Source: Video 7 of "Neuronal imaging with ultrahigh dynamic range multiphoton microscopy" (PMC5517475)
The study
The authors build an electronic add-on (active illumination, AI) that adjusts the laser power of a two-photon microscope pixel by pixel, and compare it with conventional fixed-power imaging in mouse brain tissue.

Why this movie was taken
It is one of the conventional recordings (AI off) in a set of three, with the laser power raised to improve signal-to-noise while allowing the detector to saturate. The others use lower fixed power or AI. It shows mitral/tufted cells and dendrites in the olfactory bulb of an isoflurane-anesthetised Thy1-GCaMP3 mouse, imaged in vivo through a craniotomy during odor stimulation; mitral cells were imaged 300–350 µm deep. GCaMP3 is a calcium indicator, shown in grey (brighter when calcium rises). Red most likely marks clipped (saturated) pixels, as in the paper's related figure; the video legend does not explain it. Single panel, 150 frames, 3.2 µs pixel time, 5.2 frames per second. Odor identity for this recording, odor onset and spatial scale are not given.

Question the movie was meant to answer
How well does conventional imaging at raised laser power capture fluorescence from cells and dendrites of different brightness around odor stimulation?

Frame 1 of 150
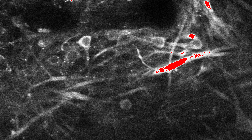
Mitral and tufted cells carry the olfactory bulb's output. Each typically receives sensory axon input through an apical dendrite tuft in a glomerulus, while its long lateral dendrites make reciprocal synapses with inhibitory granule cells. Action potentials, which in these cells also spread back into the dendrites, open voltage-gated calcium channels. GCaMP3 binds the incoming calcium and brightens, so spiking is read out as fluorescence that rises quickly and decays over hundreds of milliseconds. Odor should therefore excite some cells, and others may dim if inhibition silences their ongoing firing.

In this first frame, several somata show a cytoplasmic ring around a darker nucleus, the usual pattern when GCaMP3 stays out of the nucleus. One strongly labelled cell gives off a process, while its neighbours are faint rings. Oblique processes crossing the layer are probably lateral dendrites, and the dark, cell-free gaps above are probably blood vessels. The thickest, brightest process is already clipped along much of its length, so a further calcium rise there would be hidden, while dim somata and thin dendrites keep headroom. One frame cannot separate high resting calcium from high GCaMP3 expression or a larger dendritic volume in focus, so this is a baseline for comparison, not evidence of an odor response.

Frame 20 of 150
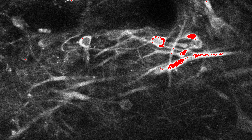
Two mitral/tufted cells are probably firing on their own in these roughly 3.7 s. The upper-left soma and its long descending process brighten together to about twice their starting signal by 2.8 s, then fall together. Nothing else in the field follows that time course and the tissue hardly moves sideways, so a burst of spikes loading this one cell with calcium explains it better than a shift of the optical section. Its process would brighten with the soma because spikes also travel into dendrites.

The soma near the crossing dendrites brightens by about a third within the first second and ends with much of its rim clipped. Its thin dendrites rise and fall with it, which again points to calcium entry throughout one cell.

The thick dendrite loses clipping at its lower end while gaining it farther along, and the short process rising from it fades. A small local depth shift or falling activity could cause this. Frame 1 is therefore not a silent baseline, and nothing here can be assigned to the odor.

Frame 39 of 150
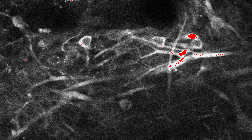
The soma near the crossing dendrites is probably losing calcium after a transient. Its rim clips widely at first, has nearly stopped clipping about 0.6 s later, partly rebrightens near 1.7 s, and ends dim around a darker centre. GCaMP3 would fade this way as spiking slows and pumps clear calcium, and the rebrightening, shared by its thin dendrites, could be a second, smaller burst. The ring-shaped soma to the left changes little, so this is not a field-wide loss of focus.

The upper-left cell keeps bursting: its soma and long process brighten again near 1.7 s and once more at the end, about 2 to 3 s apart. Because that cell brightens without its neighbours, slow rhythmic firing is likelier than rocking tissue.

The short segment above the thick dendrite, the dendrite's far end and a forked neurite brighten sharply in the last frame alone. GCaMP3 cannot usually rise and decay that fast, so small local movement probably contributes there. Without the odor's timing, spontaneous firing remains the simplest reading.

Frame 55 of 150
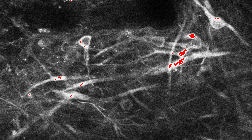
The upper-right mitral/tufted cell probably begins to fire at the end of this interval. Its soma and both tapering processes brighten by about 70% over roughly 0.8 s and begin to clip, while a small bright speck beside it keeps its sharpness, which argues against a depth shift. In two companion recordings of this field the same cell brightens at nearly the same point, just before others, so a stimulus-locked response is likely, and odor is the obvious candidate.

Fine neurites light up below it and beside the thick lower-left process in the same moments, and the lower-left dendrites brighten and begin to clip. Calcium entry along thin dendrites could reveal them without movement. The curved neurite beside the ring-shaped soma fades meanwhile, so inhibition or a small local shift is also at work.

The upper-left cell stops bursting within about 1.5 s and then stays at its floor, possibly because it is now inhibited, although this silence begins before the upper-right cell rises. The soma near the crossing dendrites also dims to a low level.

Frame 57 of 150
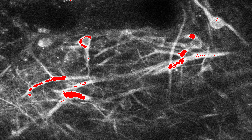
Several mitral/tufted cells probably begin firing together here. The thick lower-left dendrites brighten slightly in the first 0.2 s, then clip over long stretches in the next 0.2 s while keeping nearly the same outlines and branch points. The soma whose process descends toward them clips around its rim, the round soma to its left brightens by about half, and the fine neuropil around the dendrites brightens too. The upper-right soma, which rose about half a second earlier, now holds its high signal, so cells are recruited with different delays.

Spikes spreading through these dendrites would open calcium channels along their length. In mitral cells generally, that calcium also drives glutamate release onto granule cells, which return inhibition.

Two companion recordings of this field show the same cells rising at nearly the same point and in the same order. That repeatability favours a response to the stimulus over chance firing, although odor onset is not marked, and clipping now hides how high calcium climbs in the most active dendrites.

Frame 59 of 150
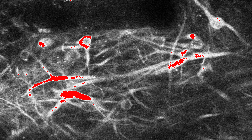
Calcium probably keeps building in the left-hand mitral/tufted cells, which suggests that firing continues rather than ending after one brief burst. Over about 0.4 s, clipping spreads along the lower-left dendrites past their branch points into thinner branches. The round soma, bright but unclipped before, begins to clip and then clips more. The soma with the descending process dips slightly, then clips in a thicker rim, and its side process brightens too. Because GCaMP3 decays slowly, closely spaced spikes would sum this way, and spikes invading the dendrites would raise calcium beyond the soma.

The response is also spreading. The round soma below the central dendrites and the small cell beneath the right-hand thick dendrite both start to brighten, as do the fainter dendrites joining the two sides, while the upper-right soma stays at its early plateau.

Clipping on the right-hand thick dendrite falls and returns on successive frames, so something faster is superimposed there, either movement or firing tied to breathing.

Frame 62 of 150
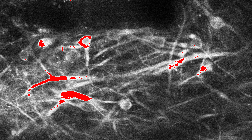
The left-hand mitral/tufted cells probably hold their calcium high for another 0.6 s. Their thick dendrites and the soma with the descending process stay clipped along nearly the same outlines, and the round soma clips slightly more. Continued firing could sustain this, but GCaMP3's slow decay would also prolong it, and clipping hides whether calcium is still climbing.

Two further cells are joining. The round soma below the central dendrites brightens on every frame to about two and a half times its resting signal, within its original outline, and its process appears. The small cell beneath the right-hand thick dendrite brightens as steadily, from one clipped point to a clipped patch. A smooth rise in two separate cells fits calcium entry better than a focus change.

The upper-right soma and its processes are meanwhile fading, so its early response was probably brief, ended by inhibition or by its firing stopping. The body beside the right-hand round soma loses clipping abruptly in the last 0.2 s, too fast for calcium clearance, so local movement probably contributes there.

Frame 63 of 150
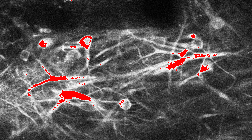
The response probably keeps spreading through the right-hand dendrites in this single 0.2 s step. The thick dendrite there clips over a much longer stretch with nearly unchanged outlines, as would fit spikes invading it, and the fainter dendrites leading to it brighten. Its clipping has been higher on every other frame, but both the stronger and the weaker frames have grown lately, so calcium is probably rising beneath that alternation.

The short segment above it and a forked neurite joining that segment sharpen at the same moment. A small local depth change could do this, as could firing grouped by breathing.

The round soma below the central dendrites continues its smooth rise and begins to clip on the side where its process arrives, while its darker centre, probably the nucleus, excludes GCaMP3.

The left-hand dendrites stay clipped much as before, and the soma with the descending process clips in a thicker rim, so their activity probably persists. The upper-right soma keeps fading.

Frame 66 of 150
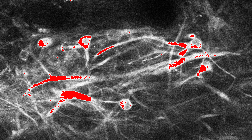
The round soma at right and the arched dendrite that seems to reach it are probably joining the calcium rise, about 1.5 s after the left-hand cells. Over about 0.6 s the soma brightens on each frame and clips more of its rim, while the dendrite changes from an indistinct, unclipped line to a bright, continuous process that clips near the soma and at its far lower end. Spikes invading the dendrite could load it this way, and the same pair also rises late in companion recordings.

The right-hand thick dendrite and the forked neurite still brighten and dim on alternate frames, but the weaker frames clip more each time, which favours calcium building underneath. The alternation is near 2.5 Hz, within the 2–4 Hz breathing range of anesthetised rodents (PMC7378796), so breathing could cause it by moving tissue or by pacing firing. A heartbeat sampled too slowly remains possible.

The upper-right soma has faded nearly to its resting level. The left-hand dendrites and somata stay clipped, consistent with sustained activity or slow GCaMP3 decay.

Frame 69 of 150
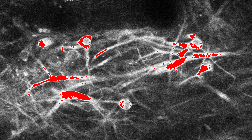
The mitral/tufted population is probably near its peak over this 0.6 s. The round soma at right still gains signal, the small cell beneath the thick dendrite keeps a large clipped patch, and the thick dendrite clips farther than in earlier frames of the same phase. The fine neuropil around the left-hand dendrites has begun to dim, so early and late cells overlap rather than moving together.

The brightening and dimming on alternate frames continues, near 2.5 Hz. Diffuse neuropil takes part, with the lower left dim when the right side is bright, and the modulation is larger than before the shared rise. Firing locked to breathing, in different phases in different cells, could do this; such locking of calcium signals is known in anesthetised mice (PMC7378796, PMC3610170).

Movement must contribute too: the arched dendrite's clipping breaks up near the round soma in the last step as a second line appears alongside, while the soma's rim stays clipped.

The left-hand dendrites and somata remain clipped, so any further rise or early decay there is hidden.

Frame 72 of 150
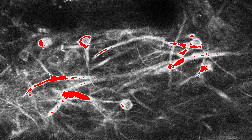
The mitral/tufted response has probably passed its peak at right, and no new cell clearly joins over this 0.6 s. The left-hand thick dendrites stay clipped, while the rim of the soma with the descending process clips slightly less by the end, which could be early calcium clearance.

At right, the thick dendrite's clipping collapses, recovers and shrinks slightly in step with the forked neurite, the same alternation as before. Compared at similar phases it now clips less than at frame 69, the small cell's patch is smaller, and the round soma at right has dimmed a little. A fall in all three suggests that firing there is weakening.

The round soma below the central dendrites clips more on its process side, then loses most of that clipping within 0.2 s. Its overall signal drops only slightly in that step, so it is probably sitting near the detector's limit, where a small fall removes many clipped points at once. A little movement could add to this, because a bent neurite beside it sharpens.

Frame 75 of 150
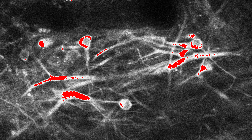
The left-hand mitral/tufted cells are possibly beginning to lose calcium, first visible where the dendrites thin out. Over about 0.6 s, clipping retreats from the outer end of the branched dendrite, mostly in the last 0.2 s, and the scattered clipped points along the lower oblique process nearly all go. If firing is slowing, pumps would clear thin branches sooner because they have more membrane per volume. Thin branches also sit closest to the clipping limit, so a modest fall shows there first, while the trunks stay clipped and could hide the same decline.

Comparing similar phases of the rocking, the branch clips less at the end than two frames earlier, which favours decay. However, a faint ring appears beside the branch tip in that same step, so a shifted section could explain the retreat.

The soma with the descending process and the round soma to its left still clip, so there is no clear somatic decay. At right, the thick dendrite's clipping only fluctuates.

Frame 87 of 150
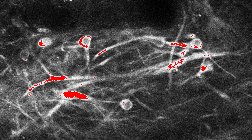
The left-hand mitral/tufted cells probably keep firing through these 2.3 s, because their somata hold nearly steady. The upper-left round soma's clipped patch shrinks briefly and recovers, and the rim of the soma with the descending process clips more on some frames and less on others, with little change on average. A GCaMP3 signal left by one early burst should have decayed clearly by now, so continuing spikes are the likelier support.

Cells that joined later are already losing calcium. The round soma below the central dendrites loses nearly all its clipping and dims by about a fifth as its dark centre re-emerges, and the round soma at right and the arched dendrite dim more slightly. Responses in this population therefore differ in duration as well as in delay.

The thick right-hand dendrite now clips strongly on one set of alternate frames and weakly on the other, so the breathing-rate alternation has grown there. The left branched dendrite clips farther toward its thin outer end at the close, while its neighbouring trunk stays clipped, hiding any modest decay.

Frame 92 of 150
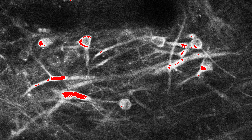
The mitral/tufted cells are probably clearing calcium from their dendrites over this roughly 1 s, as expected if firing has slowed and pumps and exchangers outpace entry. The alternate-frame modulation persists, but it affects the two sides oppositely: the left branched dendrite clips more in one phase, the right-hand segments in the other. Within each phase, clipping nonetheless recedes along the left dendrite's thin outer branch, the thick right-hand dendrite and the short segment above it, and the left-hand neuropil dims. A fall in both phases on both sides favours calcium clearance.

The soma near the crossing dendrites goes the other way. Its outline sharpens and its signal creeps up while the arched dendrite passing it dims, so it may be starting to fire again as its neighbours quieten.

The left trunks remain heavily clipped, and the soma with the descending process loses only a little of its rim clipping, so any larger decay there is hidden. Saturation leaves open whether thin branches clear before thick ones.

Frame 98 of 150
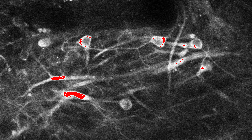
The left-hand mitral/tufted cells probably keep clearing calcium over this 1.2 s, which suggests firing has slowed or stopped there. In both phases of the alternation, clipping on the branched dendrite's thin outer arm steadily recedes and is gone over the last three frames, while the outline stays nearly unchanged. The upper-left round soma's clipped patch also shrinks and disappears, strengthening the clearance reading. The trunks stay clipped, and the soma with the descending process still clips around much of its rim until the last step, so decay there is delayed or hidden.

The soma near the crossing dendrites probably fires a burst of its own. Its signal climbs by about a fifth over the last 0.8 s, its rim begins to clip, and the thin dendrite leaving it lights up with it while neighbouring somata keep dimming. Soma and dendrite have risen and fallen as one unit before, so calcium entry into this single cell explains the change better than a depth shift. It may be released from inhibition as the others fall silent, but that is a guess.

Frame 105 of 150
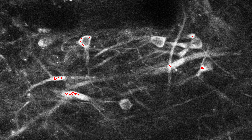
The left-hand mitral/tufted cells are probably clearing calcium from their thick dendrites as well, a decay that clipping had hidden until now. Both trunks stay heavily clipped for the first 0.6 s, then break into scattered clipped points by the end, with outlines and branch points nearly unchanged. The soma with the descending process also clips less within each phase of the alternation. Slowed or ended firing would let pumps and exchangers bring these compartments down together. The later crossing need not mean slower clearance in trunks, which may simply have started further above the detector's limit.

The lower trunk regains much of its clipping for one frame before losing it again, in step with the surrounding neuropil, so its true fall is less certain than the upper trunk's steadier one.

The soma near the crossing dendrites stops clipping within about 0.6 s and its thin dendrite fades with it, as expected when a burst ends and calcium is cleared. The small cell beneath the right-hand dendrite keeps a clipped patch, arguing against a uniform field-wide dimming.

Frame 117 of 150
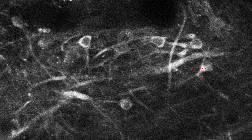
The left-hand mitral/tufted cells probably continue clearing calcium toward a lower level over these 2.3 s, and the decline no longer hides behind clipping. The thick dendrites lose nearly all their clipping within about 0.4 s on one set of alternate frames and within about a second on the other, then show at most isolated clipped points. That abruptness reflects crossing the detector's limit. The upper trunk keeps dimming with its outline preserved, while the lower trunk fades less. GCaMP3 falls over hundreds of milliseconds after a brief burst, so a decline lasting seconds suggests firing tapered off, or calcium was extruded slowly.

The soma with the descending process stops clipping within about 1.2 s but keeps a bright rim. The round soma to its left dims almost to its level before the response.

The upper-left cell is active again: its soma and long process brighten together in small bursts, its first since before the shared rise. Release from inhibition as its neighbours quieten would explain this. At right, the small cell and the thick dendrite dim more slowly.

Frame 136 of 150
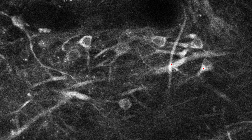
Most left-hand mitral/tufted cells have probably settled near a lower calcium level, with entry and extrusion roughly balanced after the seconds-long decline. Over these 3.7 s the upper trunk keeps similar brightness, and the soma with the descending process keeps a bright rim with little or no clipping. The lower trunk still dims, by about a tenth, so it clears last. The remaining signal could be resting calcium, low-rate firing or simply strong GCaMP3 expression.

The upper-left cell bursts more strongly than before, once near 2 s and again at the end, and its long process brightens with the soma each time. That spontaneous rhythm, seen before the shared rise, has therefore returned as the responding cells go quiet.

A faint soma with branching processes, between the ring-shaped soma and the one near the crossing dendrites, has become visible, which could be a late response or slow drift. At right, the thick dendrite clips mainly where another process crosses it, probably because their fluorescence adds together there. No second shared response is evident.

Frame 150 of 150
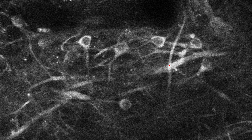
The left-hand mitral/tufted cells probably reach their resting calcium level in these last 2.7 s, with no second shared rise. Their thick dendrites stay unclipped, the lower trunk dims the last tenth to its brightness at the start of the movie, and the soma with the descending process keeps its bright rim.

The upper-left cell peaks in another burst about 1 s into the interval, then fades, soma and process together, while the soma near the crossing dendrites shows only small fluctuations. The small cell beneath the right-hand dendrite stops clipping and ends dimmer, still slightly above its level before the response, so its calcium clears slowly.

Across the movie, mitral/tufted cells rise one after another from about frame 54, the upper-right cell first and briefly, the left-hand group next, the right-hand round soma about 2 s later, and most decline over several seconds while the upper-left cell falls silent. Companion recordings repeat this order, so odor-evoked excitation and inhibition are likely, though onset is unmarked and clipping hid the peak in the most active dendrites.

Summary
Mitral/tufted cells carry the olfactory bulb's output. Their spikes spread into their dendrites and admit calcium, which GCaMP3 reports as brightening. In other work, this dendritic calcium also drives glutamate release onto granule cells, which return inhibition.

For the first 10 s, two cells were active on their own: the upper-left soma and its long process brightened together every 2 to 3 s, and the soma near the crossing dendrites brightened with its thin dendrites, then dimmed by about 7 s. From about 10.2 s (frame 54) cells rose in sequence. The upper-right cell came first and faded within about 2 s. The left-hand dendrites and two somata followed by 10.8 s, the central round soma and the small right-hand cell near 11.5 s, and the right-hand round soma and its dendrite near 12.3 s. The whole field peaked at about 12 to 13 s. The upper-left cell was silent meanwhile. The left somata held until about 17 s, then declined; the trunks had almost stopped clipping by about 22 s, as clearance outpaced entry. By 28.7 s (frame 150) the left dendrites looked much as in frame 1, the right-hand thick dendrite was much dimmer than at the start, and the upper-left cell was bursting again. Odor onset is unmarked, but two companion recordings repeat the rises at nearly the same time and in the same order, so a stimulus-locked response is likely.

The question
The movie answers this partly. Raised power makes dim somata, fine neurites and dark nuclei visible, including late in the movie (frame 150), so weakly fluorescent structures keep measurable signal. The brightest structures do not. The right-hand thick dendrite already clips in frame 1, and the left trunks and the rim of the soma with the descending process clip through the response (frames 59 and 69). The timing of the rise is visible there, but its peak is lost: the upper left trunk looks flat here from about frame 59 to 95, while in the companion AI recording it visibly declines from about frame 67. At frame 98 the trunks still clip after their thinner branches have stopped, hiding early decay. Judging the gain in signal-to-noise would need matched noise measurements across the set.

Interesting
First, cells join over about 2 s and stay active for different times. Different glomerular inputs and local inhibition could set these delays; diverse latencies and durations among mitral and tufted cells are known (PMC6597857). I am confident in the sequence, because it repeats, but not in its cause. Tracing each cell to its glomerulus and marking odor onset would test this.

Second, the upper-left cell bursts before and after the response but is silent from about 9 to 21 s (frames 47–109), and its soma is dim in the same period of both companion recordings. Odor-evoked inhibition, perhaps through granule cells, is a likely explanation, although the silence begins about 1 s before the first visible excitation. Electrical recording from that cell, or blocking inhibition, would test it.

Third, many structures and the diffuse neuropil brighten and dim on alternate frames, near 2.5 Hz, with opposite phases at left and right and more strongly during the response. Breathing in anesthetised rodents runs at 2–4 Hz and bulb calcium signals lock to it (PMC7378796), so breath-paced firing is plausible. Some neurites change too fast for GCaMP3, so local movement, by breathing or an undersampled heartbeat, must add to it. Faster imaging with a respiration recording and a calcium-insensitive fluorophore would separate these.

